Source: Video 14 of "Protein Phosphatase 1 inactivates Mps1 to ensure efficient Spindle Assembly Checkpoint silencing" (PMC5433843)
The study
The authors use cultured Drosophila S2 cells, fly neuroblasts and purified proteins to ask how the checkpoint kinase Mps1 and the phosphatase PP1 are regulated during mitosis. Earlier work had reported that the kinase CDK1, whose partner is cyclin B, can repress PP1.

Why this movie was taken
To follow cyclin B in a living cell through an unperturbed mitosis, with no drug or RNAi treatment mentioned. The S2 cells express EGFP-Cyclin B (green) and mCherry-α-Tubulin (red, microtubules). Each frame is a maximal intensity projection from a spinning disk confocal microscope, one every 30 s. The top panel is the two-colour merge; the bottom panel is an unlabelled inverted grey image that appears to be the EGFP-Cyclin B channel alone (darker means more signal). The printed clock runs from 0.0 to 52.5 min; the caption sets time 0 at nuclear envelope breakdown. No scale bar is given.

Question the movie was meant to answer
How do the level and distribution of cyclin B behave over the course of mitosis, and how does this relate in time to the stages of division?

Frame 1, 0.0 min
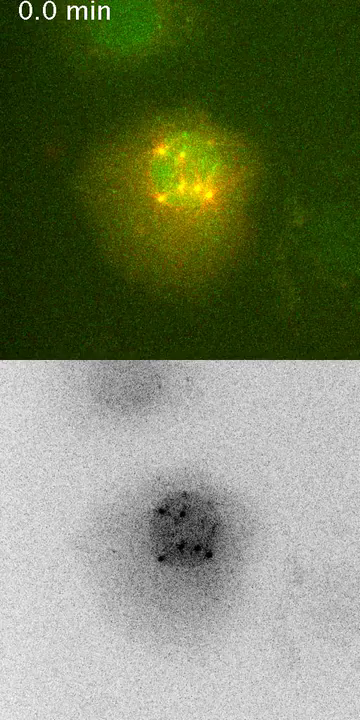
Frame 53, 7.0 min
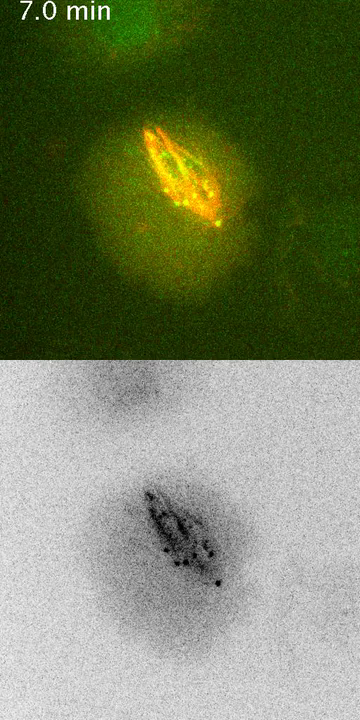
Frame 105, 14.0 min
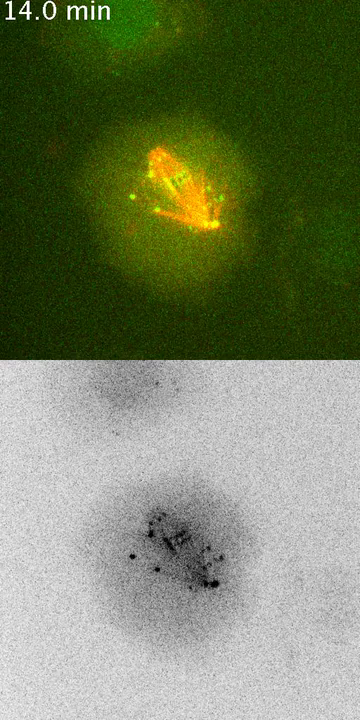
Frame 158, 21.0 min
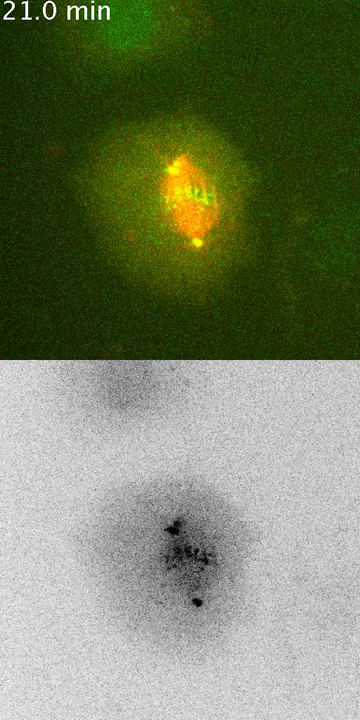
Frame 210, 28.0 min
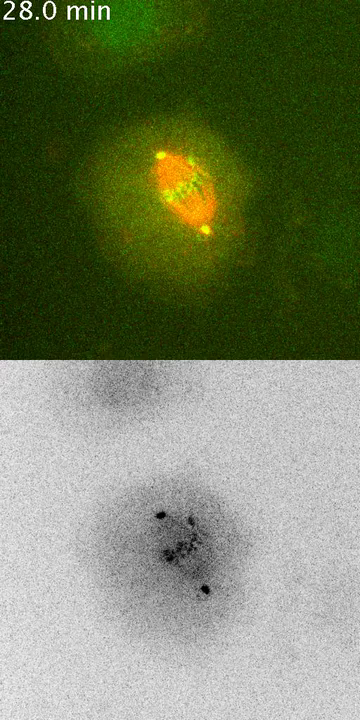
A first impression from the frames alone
A spindle pole forms without a bright centrosomal focus and acquires centrosome-like bodies about 12 min later. Seen: from about 6 to 16 min one end of the spindle is focused, even blunt, yet has no bright cyclin B/tubulin focus, while such foci crowd the other end. Three foci then cross along one flank, form a side pole and slide to the empty end by about 20 min. Both poles end with one bright, later lobed, focus. Known: fly cells can focus microtubule minus ends without centrosomes, and they cluster surplus centrosomes. Inference: clustering here is a handover to a pre-existing acentrosomal pole, not just collapse of foci onto the nearest pole. Some rule, such as pole competition or limited motor capacity, may even out the load between poles.

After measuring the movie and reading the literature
A spindle pole loses, then regains, centrosome-like bodies
In the one fly cell filmed, a spindle end that began beside a centrosome-like body outgrew it within about 4 minutes, stayed focused without a clear one for about 15 minutes, and then received at least two similar bodies that had travelled along the spindle's side; no centriole marker was present to prove what the bodies are.

A dividing fly cell usually has a centrosome at each end of its spindle, yet fly spindles can focus their ends without one. The first reader saw a pole that seemed to form without a bright centrosomal body and to receive bodies about 12 minutes later. The decisive tests, a centriole marker, a kinetochore marker and the 3D stack, cannot be run on this movie.

In this single cell the delayed arrival is seen. After removing repeated frames, the upper tip shows no strong, tubulin-rich cyclin B focus from about 3.5 to 18 minutes. Three single bright foci carrying tubulin move out along the left flank between 9 and 16 minutes. Two of the three are followed into a side pole that merges with the upper tip at 19-20 minutes, when bright pixels there rise from 5 to between 31 and 58. The third is lost in a row of weaker dots. Both poles then carry foci of similar strength into anaphase.

The beginning differs from the first reading. At nuclear envelope breakdown the upper corner already holds a green focus with the strongest tubulin aster measured. For three minutes it stays within about 11 pixels of the tip; by 6.5 minutes the tip is 64 pixels away. Seven of eight linking settings support its descent to the lower half. One keeps it in the upper part, and it is faint from 4.5 to 6 minutes. At 7.5 minutes it meets another focus: three settings make it one of the returning bodies, four leave it at the lower pole. So this pole was probably not born without a centrosome-like body, but lost contact with one.

Weaker dots sit at the tip from 6 to 9.5 minutes, some as bright as a centrosome-like focus. They become a pair with little tubulin that drifts off, as sister kinetochores would, which disfavours but does not exclude a centrosome there.

The likeliest cause, untested here, is ordinary: microtubule bundles build and focus a pole, centrosomes attach loosely, and surplus ones are clustered. The nearest paper opened says that S2 cells often have several centrosomes and predicts poles with none; others show foci gathering at poles and centrosomes detaching from them. What remains new is the live order of events in one cell, and classic S2 studies could not be read.

Nothing supports a rule balancing centrosomes between poles. None of five other movies shows a handover, though none has a suitable marker; two show related behaviour. The paper uses this movie only for cyclin B levels.

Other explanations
1. First reader's version (pole acentrosomal from the start): about 20%. For: no centriole marker, so U1 may not be a centrosome. Against: U1's green focus and red aster at t0-t3.
2. Simple collapse of a three-pole spindle onto the nearest pole: about 40% as part of the account. For: A had its own side pole at t6-t9 and the last side pole merges with the nearest tip at t36-t40. Against it as the whole story: B and C first emerged from the lower half.
3. Travelling foci are kinetochores: under 10% for A, B and C, which are brighter (70-86 at peak against about 40-55), single and tubulin-positive off the spindle. About 30% for part of the U1 track at t9-t12, where its contrast is in the kinetochore range.
4. The tip foci at 6-9.5 min include a centrosome, so the pole was never empty: about 15%. For: DoG up to 65, over tubulin. Against: they become a pair with little tubulin that leaves.
5. Acentriolar or fragmented PCM foci rather than centriole-bearing centrosomes: about 25%; not testable here.
6. A centrosome outside the imaged depth: about 10%; not testable from a projection.
7. A rule that evens out centrosome load between poles: about 5%. Similar final intensities in one cell, clipped by saturation, do not test it.

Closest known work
Nearest opened: PMC6772098 states that S2 cells often contain multiple centrosomes, can divide without them, and that failed separation would give a bipolar spindle with both centrosomes at one pole and none at the other; multiple centrosomes overlap or cluster at poles. Same: cell type, surplus, pole without centrosome. Different: fixed counts under RNAi. Left as new: the live time course in one cell (pole outgrows a body, stays focused, is later supplied).
PMC4447278 (opened): in Sas-4 mutant fly brain cells, live Cnn foci form and cluster at poles by metaphase; K-fibres grow outward and are then gathered. Different: no centrioles; no focus seen leaving a pole.
PMC4802056 (opened): HSET/CEP215 tether centrosomes to poles; in mutants they detach; surplus centrosomes resolve through multipolar intermediates. Different: vertebrate cells, mutation.
PMC9323100 (abstract only): kinetochore-driven microtubule growth in fly cells.
Classic S2 papers on Ncd/dynein pole focusing and on suppression of multipolar division are recalled only; two identifiers tried were not available, so prior live description is possible.

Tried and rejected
Repeated frames: each image is repeated 3-4 times, so I used unique images. Panel mismatch: merge green and grey panel agree, r = 0.997-0.998. Tip foci at 6-9.5 min as a centrosome: disfavoured, not excluded. Counting bodies by integrated intensity: lower bound only, saturated. Greedy tracking joins U1 to B backwards but to a lower-pole focus forwards; global linking splits 3/4/1. Automatic lower-tip detection fails around t15-t18, and the axis at t0 is meaningless. Other movies: green markers are not centrosomal, so only tubulin asters could be compared, in sampled frames.

